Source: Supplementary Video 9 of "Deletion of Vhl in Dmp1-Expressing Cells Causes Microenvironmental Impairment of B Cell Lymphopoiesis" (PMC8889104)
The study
The authors delete the gene Vhl in Dmp1-expressing cells of mice (mainly osteocytes, also late osteoblasts and some mesenchymal stem cells) and examine the bone marrow, its blood vessels and B cell development, comparing them with control mice at several ages.

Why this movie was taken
It is a representative recording for measuring vessel permeability in the marrow of the calvaria (skull bone) of a living, anaesthetised mouse. By file number it is the 6-week-old control (Vhl not deleted); the frames carry no genotype label, so this rests on the numbering. 70 kDa Rhodamine B-Dextran, a fluorescent blood tracer, was injected behind the eye while the mouse was on the two-photon microscope, and recording began immediately. Single greyscale panel; white is dextran fluorescence. Brightness and contrast were adjusted for display. There are 11 frames; the printed clock reads 5 s in the first and 30 s in the last. Scale bar about 50 µm.

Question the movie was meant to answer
How is the tracer distributed inside and outside the vessels during the first half minute after injection, and does this change with time?

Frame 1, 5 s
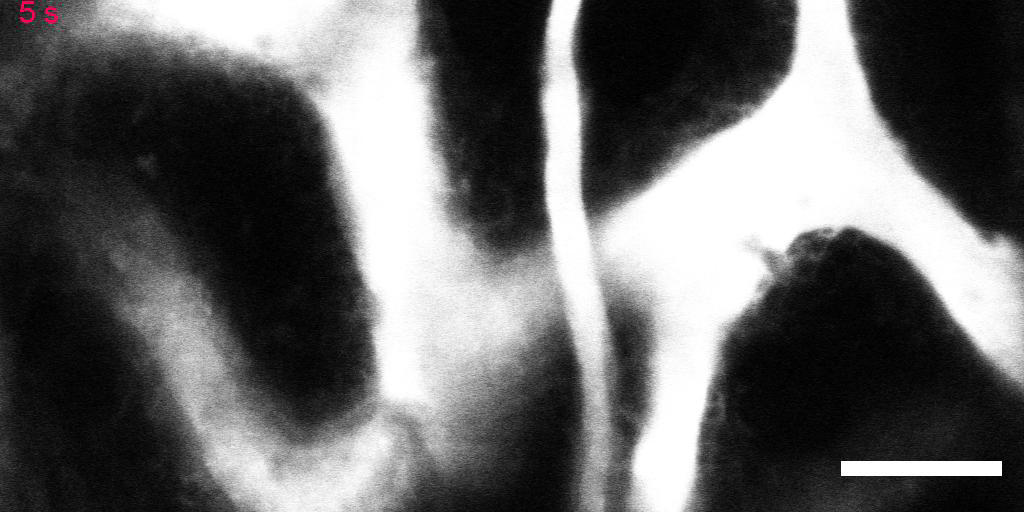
The calvarial marrow is drained by sinusoids, wide, thin-walled vessels that form a branching network among packed blood-forming cells. In marrow generally, arterioles with tighter walls feed these sinusoids, whose endothelium has little supporting basement membrane and lets plasma macromolecules, and migrating blood cells, cross more readily. VHL normally marks HIF-α for degradation, so deleting it in osteocytes could alter the signals bone sends to these vessels; this animal, presumably the control, supplies the baseline. The 70 kDa dextran is close to albumin in mass, so its movement from plasma into the interstitium tests the endothelial barrier.

At 5 s the circulation has already delivered dextran throughout the visible network. Branches roughly 20–40 µm wide, probably sinusoids, are filled, and a straight vessel about 10 µm wide crosses them. It is probably an artery or arteriole, which in other calvaria average 6–11 µm against about 21 µm for sinusoids (PMC7156750), although width alone cannot prove that. The curved vessel bounding the enclosed marrow is dimmer, perhaps because it lies deeper or is still filling.

Most tissue between vessels remains dark, so little tracer has accumulated there. Faint haze and a fine scalloped rim beside the sinusoidal junction could be early leakage around perivascular cells, or out-of-focus vessel signal. The lumens are near display saturation, so the interstitium will be the more informative compartment.

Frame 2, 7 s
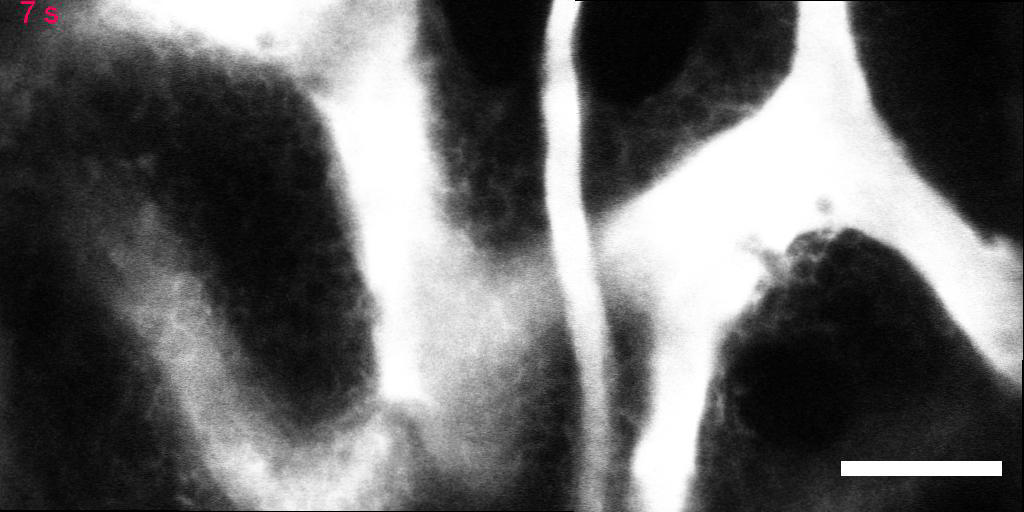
Dextran is now leaving the sinusoids and spreading through the narrow fluid spaces between marrow cells. Beside the broad sinusoid, and between the oblique sinusoid and the thin straight vessel, formerly dark tissue has gained a faint honeycomb: tracer outlines unlabelled bodies that are probably intact blood-forming cells excluding it. The scalloped rim at the junction has become a clearer mesh of such outlines, favouring early leakage over simple out-of-focus vessel signal, though a slight focus shift could contribute.

Such a gain within about 2 s suggests a very permeable sinusoidal wall even in a presumed control; a larger dextran likewise entered calvarial marrow as soon as it reached the vessels (PMC7736317). Whether it passes between or through endothelial cells cannot be resolved. Vessel signal drops in the same interval: less of the lumen is saturated and the curved vessel dims by about 4%. That fits the injected bolus mixing through the circulation, though focus could share in it, and it gives no support for late filling of the curved vessel; greater depth is the likelier reason for its dimness.

Entry is uneven. Sharply bounded dark areas flanking the upper straight vessel stay empty, perhaps because they are bone or lie away from leaky sinusoids. A small unlabelled body inside the junction lies about 6 µm beyond a faint shadow seen there at 5 s, perhaps one blood cell moving slowly near the wall.

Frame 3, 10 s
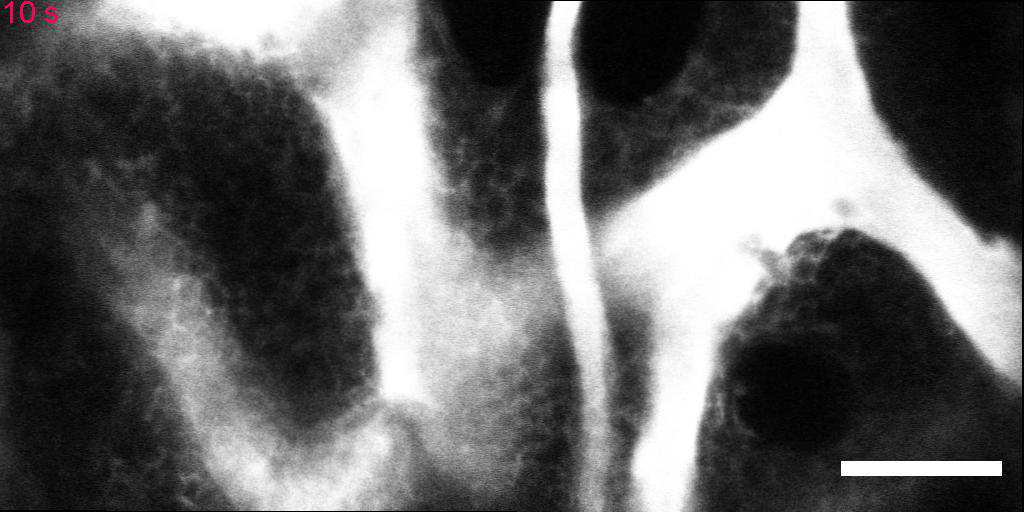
Dextran keeps accumulating in the marrow interstitium and is reaching farther from the sinusoids. The honeycomb is clearer in the tissue enclosed by the curved vessel and between the broad sinusoid and the straight vessel, so tracer is probably moving by diffusion and fluid flow along the gaps between cells. The lumens still look full, but display saturation would hide a modest fall in plasma tracer.

Below the junction, rising interstitial signal now outlines a smooth, round body roughly 30–35 µm across that excludes dextran, perhaps an adipocyte or a peg of bone. A megakaryocyte is possible but would be a large one, as they average about 20 µm in mouse marrow (PMC5527048). The dark areas beside the upper straight vessel now have similarly rounded edges, so my earlier suggestion that they lie away from leaky sinusoids looks less likely; they may be the same kind of structure.

The small unlabelled body near the junction's wall has gone about 6 µm farther along, matching its previous step. Two equal steps make one cell likely, travelling at about 2.5 µm/s, far slower than the roughly 200 µm/s of red cells in calvarial sinusoids (PMC7156750), as a leukocyte rolling on the endothelium might.

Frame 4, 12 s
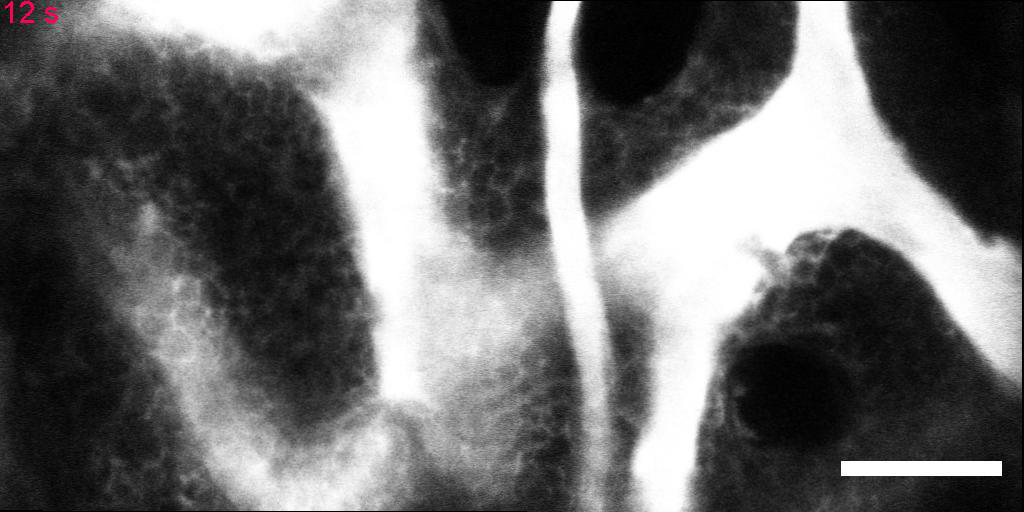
Tracer continues to build up between the marrow cells, a little more slowly than in the first 5 s of recording, and it now outlines individual cells farther from the sinusoids. The mesh sharpens between the broad sinusoid and the straight vessel, in the tissue enclosed by the curved vessel, and around the large round body, which still excludes dextran and stands out more as its surroundings brighten.

Cell outlines show clearly over the dim curved vessel itself, so the focal plane probably passes through marrow cells lying above it; this supports depth as the cause of its dimness. Along its lower course, the straight vessel is flanked by tissue that stays relatively dark, without a bright cuff. That fits a tighter arteriolar wall, with the tracer coming mainly from sinusoids, although blurred signal from deeper vessels complicates the comparison.

The small unlabelled body has left its place in the junction, and a faint, stretched shadow now lies about 22 µm farther along the same wall. If this is the same cell it briefly sped up to about 9 µm/s, as a rolling cell does when it loses its grip and flow carries it on; a different cell could give the same picture.

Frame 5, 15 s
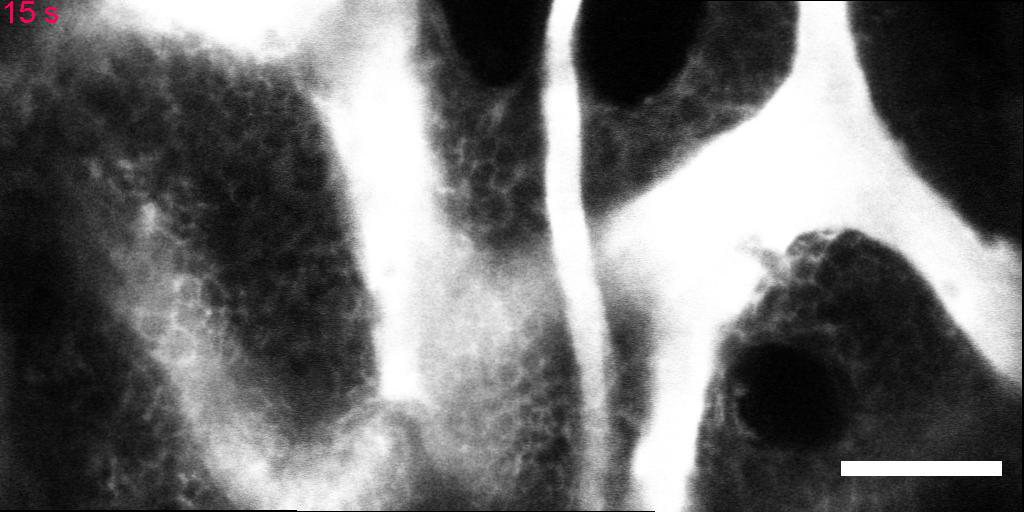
The interstitial pool of dextran is still growing. The mesh is clearer between the broad sinusoid and the straight vessel and below the junction, where it outlines bodies roughly 6–8 µm across, a size that fits blood-forming cells. Their interiors stay dark, so tracer is still confined mainly to the fluid gaps, with no obvious bulk uptake. The middle of the tissue enclosed by the curved vessel and the broad sinusoid has brightened along with its edges, so tracer is reaching marrow cells farther from the visible vessels.

The curved vessel is unchanged, and the haze beside the broad sinusoid, probably a deeper sinusoid passing under the straight vessel, is only marginally dimmer. Plasma concentration therefore shows no clear fall in this interval, although tracer in the tissue lying over these vessels could mask one.

The large round body still excludes tracer, with a crisper edge. Inside the right-hand sinusoidal branch a faint unlabelled body, close to the inner wall, lies about 20 µm beyond the stretched shadow seen at 12 s. It may be the cell followed since the first frame, still travelling along the same side of the vessel, but steps this long leave its identity uncertain.

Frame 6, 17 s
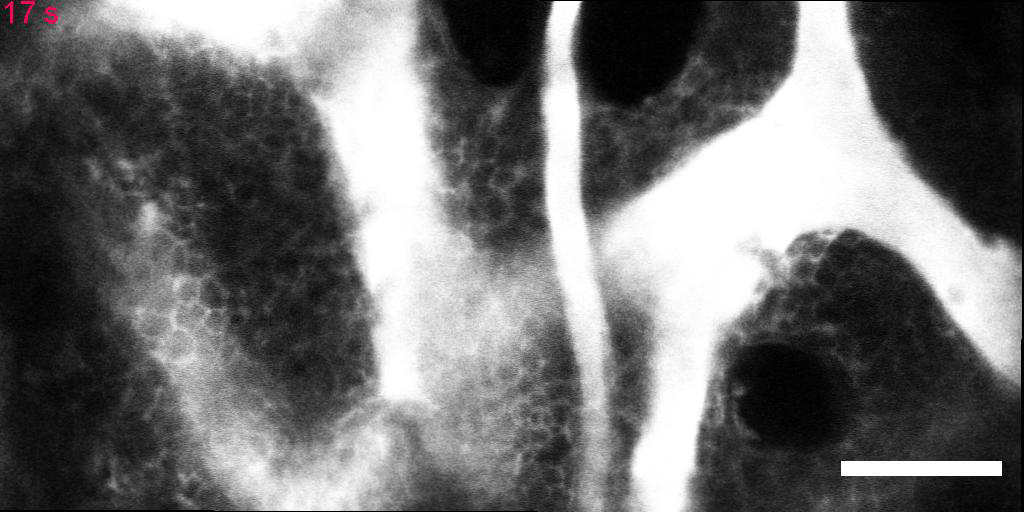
Dextran continues to fill the fluid gaps between marrow cells throughout the tissue enclosed by the broad sinusoid and the curved vessel. Cell outlines have become more continuous along the sinusoid's upper flank and above the curved vessel. The middle of this region remains darkest but gains at least as much signal as the edge, after lagging behind it in the first frames. That order fits tracer entering from the surrounding sinusoids and working inward between cells, although supply from vessels out of the plane could also fill the middle. Slightly sharper focus helps the outlines but would not by itself brighten the whole tissue.

Small, faintly dark bodies now indent the broad sinusoid's bright edge. They are probably dextran-excluding blood cells, perhaps leukocytes moving slowly or pausing at the wall, since fast-flowing cells would tend to smear during scanning; one frame cannot show adhesion or crossing. The body in the right-hand sinusoidal branch has advanced less than 3 µm, about 1 µm/s, so it has become very slow compared with free-flowing blood. The haze beside the broad sinusoid has not dimmed further.

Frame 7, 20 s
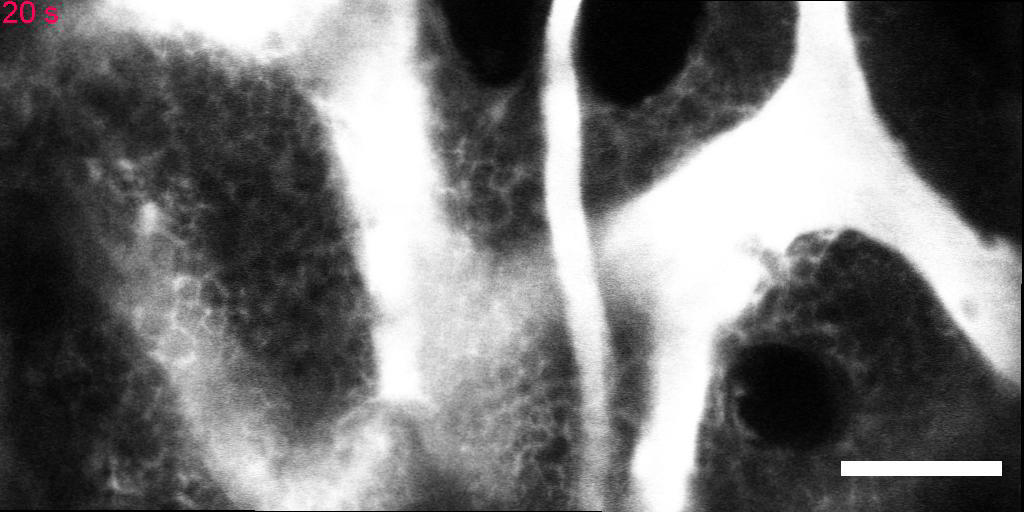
Dextran is still entering the gaps between marrow cells. The tissue between the broad sinusoid and the curved vessel has gained about a tenth in signal, and its darkest part, in the middle, rises as much as its edges. The outlines along the sinusoid's upper flank look softer, probably from a small focus shift, but the whole tissue brightens regardless, so inward spread continues. Each new gain is smaller than the first ones, as expected when the plasma-to-tissue gradient shrinks, though saturated lumens prevent a direct test. The large round body still excludes tracer.

Blood cells move slowly inside the sinusoids. The unlabelled body in the right-hand branch appears about 6 µm farther along, and the two indentations on the broad sinusoid's edge lie roughly 3 µm and 10 µm farther down the vessel, with another appearing higher up. If the branch body is the same cell, it is moving at about 2.4 µm/s, compatible with a slowly rolling leukocyte, though successive different cells could give the same picture.

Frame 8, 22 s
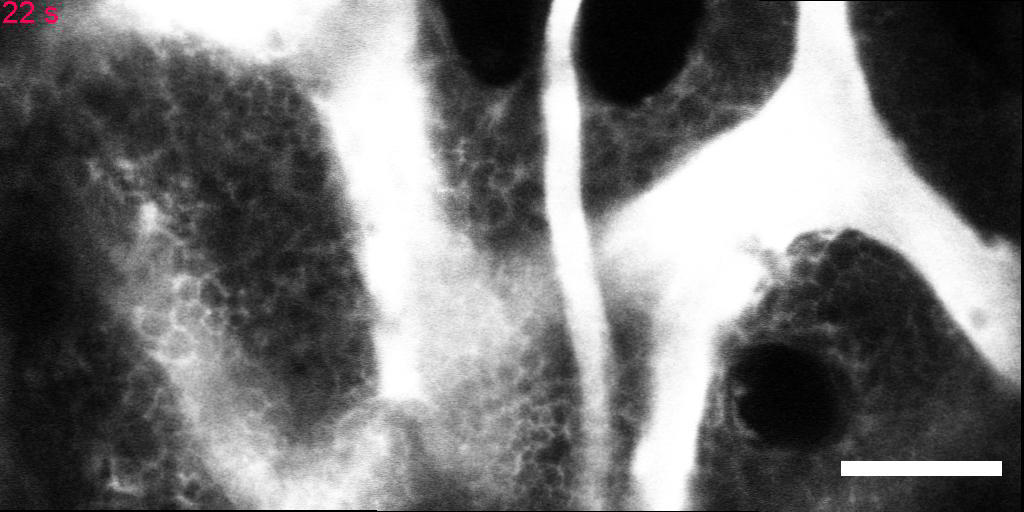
Dextran continues to accumulate in the gaps between marrow cells, which gain about another tenth in signal in the enclosed tissue. Cell outlines are crisp again along the broad sinusoid's flank, farther into the tissue it encloses with the curved vessel, and beside the lower straight vessel. So quick a return suggests the softening at 20 s was a focus shift. Focus does not account for the tissue gain itself, because average signal rose smoothly through both the softer and the sharper frames. The cell interiors and the large round body still exclude tracer.

The unlabelled body in the right-hand sinusoidal branch has advanced again, by about 4 µm in the same direction. Successive steps in one direction make one slowly travelling cell more likely than a succession of different cells. Its speed, just under 2 µm/s, fits a leukocyte rolling or crawling along the endothelium, although wall contact is not resolved. The two indentations on the broad sinusoid's edge are each only about 2 µm farther down than at 20 s, so they too are probably individual slow cells hugging the wall.

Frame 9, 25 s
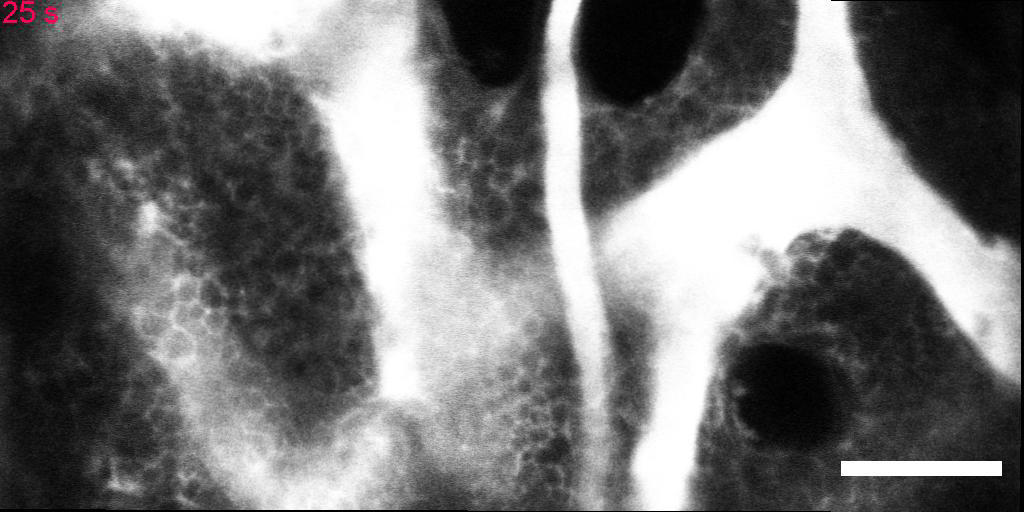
The marrow's interstitial dextran pool is still growing, but each gain is now roughly half of those in the first intervals. The enclosed tissue brightens by about 8% in its middle, and the mesh between the broad sinusoid and the straight vessel gains more slowly, as it was brighter to begin with. Slowing of this kind fits a narrowing difference between plasma and interstitium, though a fall in plasma tracer would act the same way. The marrow cells and large round body still exclude tracer.

Blood cells keep moving inside the filled sinusoids. The unlabelled body in the right-hand branch has gone about 3–4 µm farther from the junction, again in the same direction, which strengthens the case for one slow cell, probably a rolling or crawling leukocyte. At the broad sinusoid's edge, a shadow roughly 6–7 µm across lies about 4 µm farther down the vessel, while a smaller one above it has moved about 2 µm. If these are the same cells as at 22 s, they are travelling at different speeds, as cells gripping the endothelium to different degrees would, but neither is seen crossing the wall.

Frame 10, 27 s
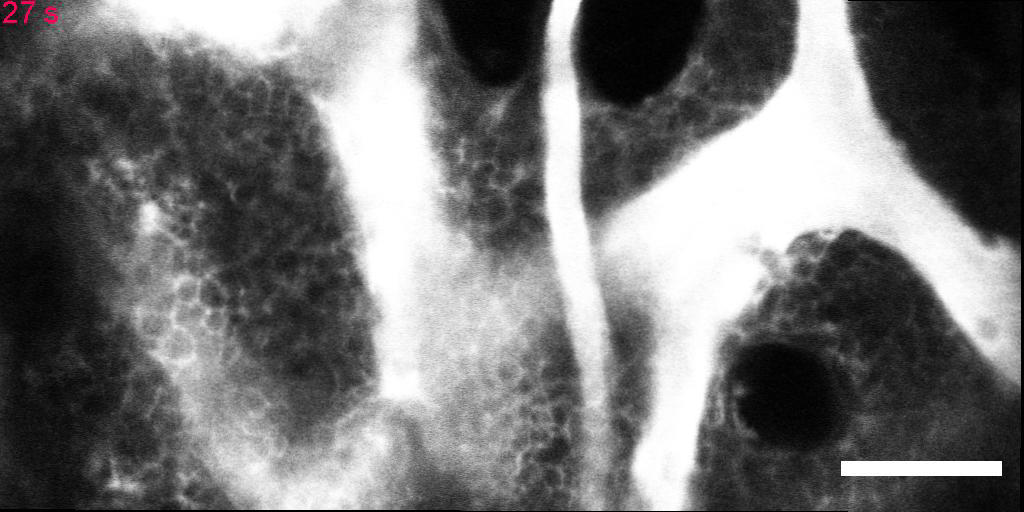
Dextran continues to enter the fluid gaps between marrow cells, slowly. Outlines over the curved vessel and beside the lower straight vessel are crisper, partly from focus, but the middle of the enclosed tissue has also gained about 6%. Its signal is now close to that of the tissue nearer the broad sinusoid, as expected when tracer evens out along the gaps between cells. The large round body still excludes tracer.

The unlabelled body in the right-hand branch has moved only about 2 µm farther, and now stands out as a compact dark spot. If it is the cell followed since 15 s, it has slowed to under 1 µm/s, as a rolling leukocyte can when it grips the endothelium more firmly, though wall contact is still not resolved. At the broad sinusoid's edge, the larger shadow has left its place at 25 s, and a fainter one lies about 9 µm farther down the vessel, so the cell was probably carried on. The smaller one above has scarcely shifted. Nothing shows either entering the tissue.

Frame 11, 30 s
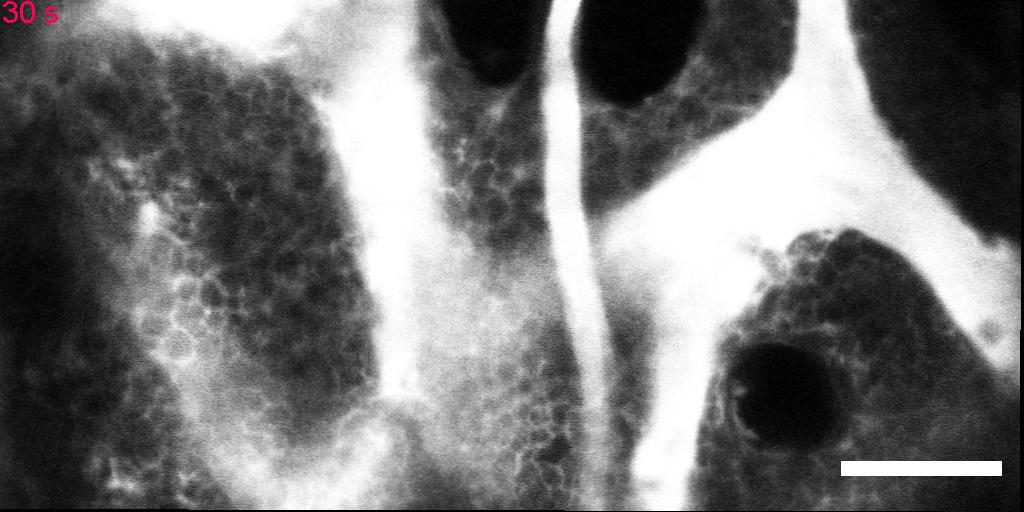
The marrow ends the recording with dextran in two compartments, the sinusoidal plasma and the fluid gaps between blood-forming cells, and the tissue pool is still rising: the enclosed marrow gains about another 6%. Outlines over the curved vessel and along the upper edge of the enclosed tissue have softened slightly, probably a small focus shift. The least saturated lumens, such as the upper stem of the right-hand sinusoid, are slightly dimmer than at the start, which fits a modest fall in plasma tracer, but saturation hides its size.

The unlabelled body in the right-hand branch has moved only about 1 µm. If it is the same cell, it has nearly stopped, as a rolling leukocyte does when it arrests on endothelium, though a wall contact is still unresolved. The small indentation on the broad sinusoid's edge has also stopped.

Over the half minute, leakage was fastest early and slowed to roughly 40% of its first rate without reaching a plateau. Marrow cells and the large round body still exclude tracer, so this presumed control has leaky sinusoids but no obvious bulk uptake.

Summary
Calvarial marrow sinusoids carry blood past tightly packed blood-forming cells, and their thin endothelium lets plasma macromolecules pass into the fluid between those cells. At 5 s the visible vessels already held 70 kDa dextran, while most surrounding tissue was dark. From 7 s tracer accumulated outside them, outlining individual marrow cells as a honeycomb. Tissue signal then rose in every interval to 30 s. The gains shrank to about 40% of the first ones but did not stop, and small focus shifts changed the sharpness of the outlines without reversing the rise. In the tissue enclosed by the broad sinusoid and the curved vessel, the edge brightened first and the middle caught up, which fits tracer working inward between cells.

Tracer stayed mainly in gaps between cells, leaving their interiors and several large rounded bodies dark. The thin straight vessel, probably arterial, developed no bright cuff, consistent with entry mainly from sinusoids. Inside the right-hand sinusoidal branch, an unlabelled body, probably one leukocyte, moved at about 1–2.5 µm/s and had almost stopped by 30 s. Vessel signal fell between 5 and 7 s and drifted slightly lower afterwards, as expected for a mixing bolus, but saturation hides the size of the fall.

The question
The movie answers this partly. Dextran is almost wholly within vessels at 5 s, occupies both vessels and the gaps between marrow cells by 12 s, and remains in both at 30 s. In the enclosed marrow, displayed signal rises more than fivefold; about half of that gain comes by 15 s and the rest afterwards, with a further 50% increase between 17 and 30 s. It slows but reaches no plateau. Distribution is uneven: the tissue right of the right-hand sinusoid stays much darker than the marrow around the broad sinusoid.

The direction of change is clear, but permeability is not measured. Saturated lumens hide the plasma concentration, and display contrast was adjusted. In the study's matching Vhl-deleted recording, tissue is already outlined at 5 s and its signal flattens in several regions after about 20–25 s. With one mouse each and possibly different injection timing, that cannot be read as an effect of Vhl.

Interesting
Three smooth rounded structures, two flanking the straight vessel and one below the junction, exclude dextran throughout. The lower one is roughly 30–35 µm across; the other two are about 30 and 37 µm wide but cut off by the field edge. They could be adipocytes or pegs of bone, since the study's z-stacks show rounded, dextran-free bone between sinusoids. Megakaryocytes are less likely, averaging about 20 µm (PMC5527048). Second-harmonic imaging, a lipid dye and CD41 labelling would distinguish them.

The unlabelled body in the right-hand branch travels about 13 µm from 17 to 25 s, then about 3 µm by 30 s, roughly a hundred times slower than red cells in calvarial sinusoids (PMC7156750). A similar body moved along the junction's wall at 2.5 µm/s from 5 to 10 s and may be the same cell, linked by fainter shadows at 12 and 15 s. Smaller shadows at the broad sinusoid's edge also move slowly, and one stops. These may be leukocytes slowing to arrest. I am fairly confident of one cell from 15 s onward, but not that it adheres. Faster imaging with CD45 and endothelial labels, with selectin or integrin blockade, would test this.

Small bright patches grow steadily beside the curved vessel's upper end and at its lower outer side, clearest at 25–30 s. They may be wider fluid pockets or early uptake by macrophages or endothelium; pockets seem likelier in so short a time, with low confidence. Z-stacks, macrophage labelling and imaging after tracer washout would separate these.

